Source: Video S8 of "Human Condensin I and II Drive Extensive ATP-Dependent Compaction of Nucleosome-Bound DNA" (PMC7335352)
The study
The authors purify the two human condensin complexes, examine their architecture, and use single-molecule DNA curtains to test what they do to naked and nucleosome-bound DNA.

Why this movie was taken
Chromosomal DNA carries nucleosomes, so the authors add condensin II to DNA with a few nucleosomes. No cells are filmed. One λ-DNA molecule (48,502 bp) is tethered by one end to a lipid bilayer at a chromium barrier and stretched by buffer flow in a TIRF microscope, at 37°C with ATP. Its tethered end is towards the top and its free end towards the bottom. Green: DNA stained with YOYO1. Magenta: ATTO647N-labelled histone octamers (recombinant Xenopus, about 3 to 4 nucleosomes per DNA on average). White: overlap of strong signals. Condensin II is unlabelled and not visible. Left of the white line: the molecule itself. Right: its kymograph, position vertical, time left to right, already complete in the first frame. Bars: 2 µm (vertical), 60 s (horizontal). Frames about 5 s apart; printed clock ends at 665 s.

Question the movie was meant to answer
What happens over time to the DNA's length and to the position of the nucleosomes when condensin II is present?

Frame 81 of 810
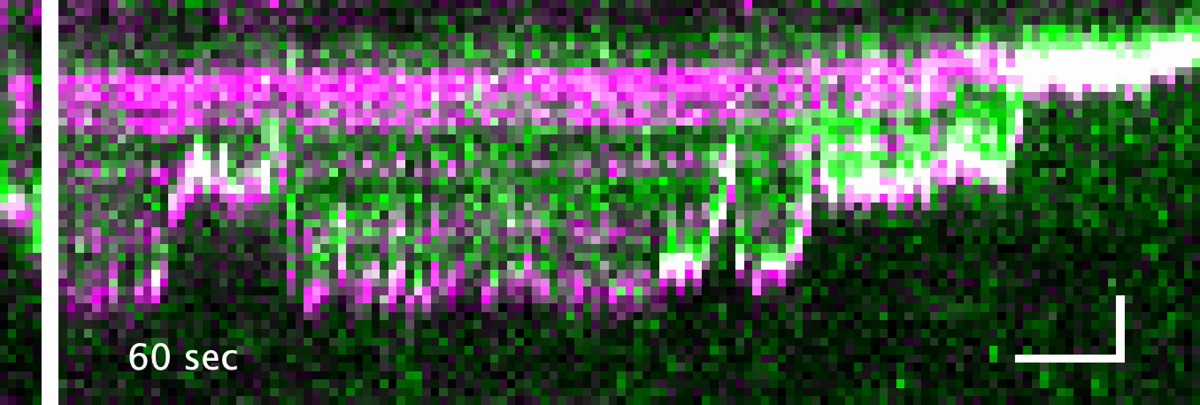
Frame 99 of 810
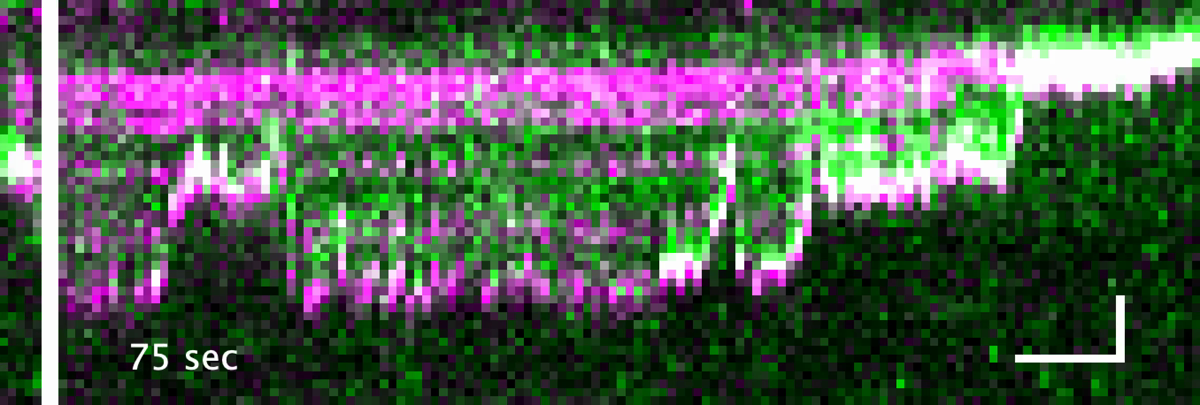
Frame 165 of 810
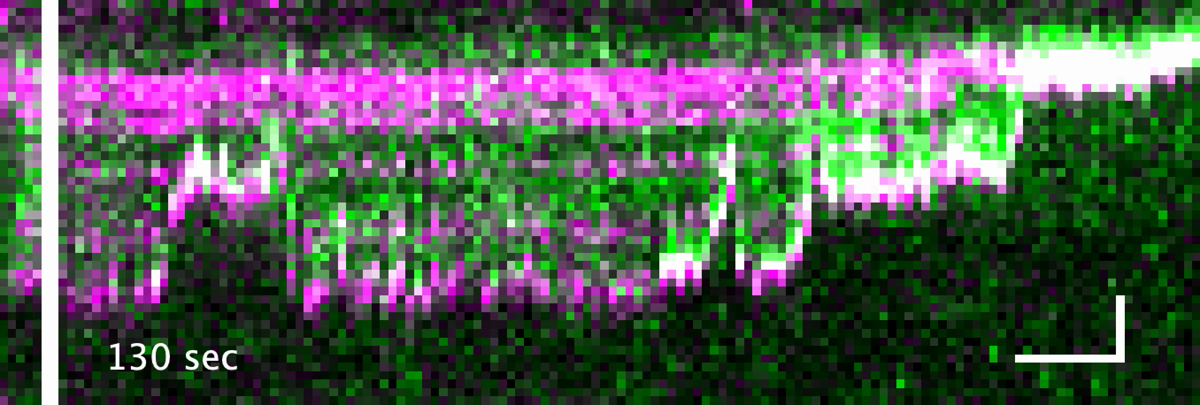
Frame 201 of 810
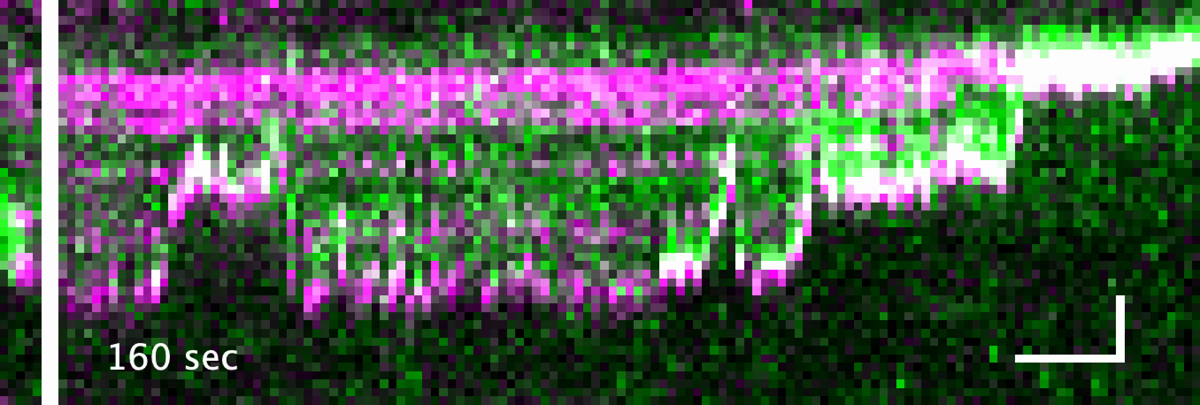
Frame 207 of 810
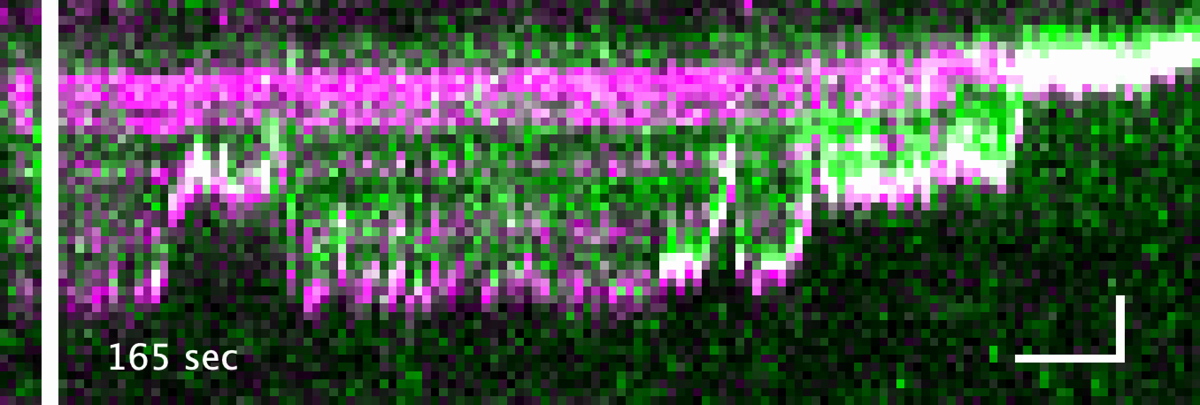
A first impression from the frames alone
Three rounds of shortening stop or fail at nearly the same place. Frames: round 1 wavers at about 2.4 to 3.4 µm beyond the tether-proximal histones and then releases. Round 2 reaches about 3 µm and releases. Round 3 stalls near 3 µm for more than 100 s before the final collapse passes this point. On extended DNA, the inner intermediate nucleosome sits at about 2.4 µm. Inference: one explanation is a force balance, where tension in the remaining upstream DNA matches what condensin II can resist. The other is a local obstacle or preferred site, such as a nucleosome, other histone cluster or DNA sequence. The background does not mention a preferred stopping point. The notes say nucleosomes do not visibly block uptake, but a recurrent stall there would qualify that.

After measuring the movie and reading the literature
Three DNA shortening attempts pause near one length
A motor protein shortened one DNA molecule three times and each time slowed or turned back at nearly the same length, but the DNA was not equally relaxed each time and other molecules stop at many lengths, so coincidence is the safest reading.

Condensin reels DNA into loops. Here condensin II shortens one flow-stretched DNA three times, and the first reader noticed that the attempts stop or fail at nearly the same place.

The failed tests first. A force balance in the remaining upstream DNA predicts equal upstream stretch at the repeated level. It is not equal: a histone band near the tether stays at 0.97 of its extended distance in round 1 but moves to 0.87 and then 0.82 in round 3. A change of flow, the decisive test, is not in the data.

The coincidence itself is real but narrow. In 3 of 3 rounds on one molecule the lower edge reaches 5.16, 5.20 and 5.22 um from the tether. Only rounds 1 and 3 dwell there. Round 1 advances further before releasing; round 2 turns within a frame and falls back to a distal plateau; round 3 creeps inward and then collapses to the barrier. Only the lower edge matches: the bright DNA begins near row 16 in round 1 and near row 13 in early round 3. The paper reads such trails as loops extended by flow. Condensin is unlabelled, so its position is unseen.

The inner nucleosome is a poor obstacle. In early round 3 a separate histone peak lies upstream of the main cluster. If it is that nucleosome, the pause precedes it; if it sits in the trail, condensin has passed it. The paper finds 141 of 178 condensin II encounters unimpeded.

Other molecules give little support. In S4, condensin II on naked DNA has turning points at rows 16, 18, 20 and 16, so 2 of 4 agree. S2 flattens once, at about 0.63 of its starting extension, close to the level here, but one stop cannot recur. S7, with condensin I, scatters. Fig S3B shows condensin II on naked DNA stopping anywhere from about 0.25 to 0.75 of full extension by eye. Scatter between molecules is what the first reader said would refute the idea.

A rough simulation gives 3-6% for three independent stops this close, before allowing for the pattern being picked after looking.

My reading: ordinary stochastic slowing, slipping and release, with coincident levels (about 50%). Load-limited extrusion remains possible (about 30%), because the load on the motor itself was not measured and other studies report SMC stalling near 60-65% extension. The cause is untested. The nearest paper is the source itself, which displays this molecule in Fig 7A and counts such stops in Fig 7B; only the agreement of edges, on one molecule, is left as new.

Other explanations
1. Load-limited extrusion, about 30%. For: the free end bears less force and tense DNA is a poor substrate (paper); S2 flattens at about 0.63 of starting extension, near 0.62-0.63 here; S4 repeats one level without nucleosomes in 2 of 4 turning points. Against: upstream DNA relaxed in round 3 but hardly in round 1 at the same edge level; round 3 passes the level and collapses; S4 peaks at about 0.46 (tether row approximate, measured at the condensin); Fig S3B scatters. A version in which the load on the motor, not the upstream extension, matters is not excluded, since drag on the cluster was not measured.

2. Block at the inner intermediate nucleosome, about 5%. For: close in space (extended row 19-20). Against: in round 3 a separate histone peak at row 16-17 lies upstream of the main cluster; if it is that nucleosome the cluster has not reached it, and if it is inside the trail condensin has passed it. The final collapse passes it. About 80% of encounters are unimpeded. Identity of this peak is inferred.

3. Another site (sequence, tether-side histones), about 10%. The round 3 trail top (12.8) lies beside the second histone band (12), but this is not so in round 1 (16.4). Not testable without kilobase positions.

4. Surface sticking or a retained complex, about 5%. The repeated distal plateau (33.0, 33.5) fits a retained complex but does not explain the proximal level.

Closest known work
PMC7335352 (opened) is the nearest: same molecule and event classes; what is left is only the edge coincidence.
PMC7316503 (opened): loop extrusion stops at about 65% relative extension, about 0.16 pN. Differs: doubly tethered DNA in Xenopus extract, where tension rises as the loop grows; here the upstream band moved inward.
PMC10132971 (opened): Smc5/6 stalling force, few loops above 60% extension; doubly tethered.
PMC9122525 (opened): model; at fixed tension, stalling then reversal above about 0.5 pN.
PMC10199080 (opened): large roadblocks pass into loops in most cases; nucleosomes said to be passable.
PMC5709735, PMC5660149 (search results only): yeast condensin under force.

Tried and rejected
My first draft preferred force balance; the upstream-band test and Fig S3B came out against its simple form, so it was lowered from 60% to 30%. DNA content from YOYO: rejected, saturated. Automatic edge tracking fails on extended columns of the main movie; only compacted columns were used. Upper edge of the tether-side band also moves (7.49 to 6.33), but it is close to the tether and saturated, so the lower edge was used; the late round 3 lower edge (15.0 +/- 1.44) is unreliable as the cluster merges and was dropped. S4 columns after 109 were excluded because the tracker picks up the scale bar. Seven literature searches found no title or abstract on repeated stop positions within one molecule.

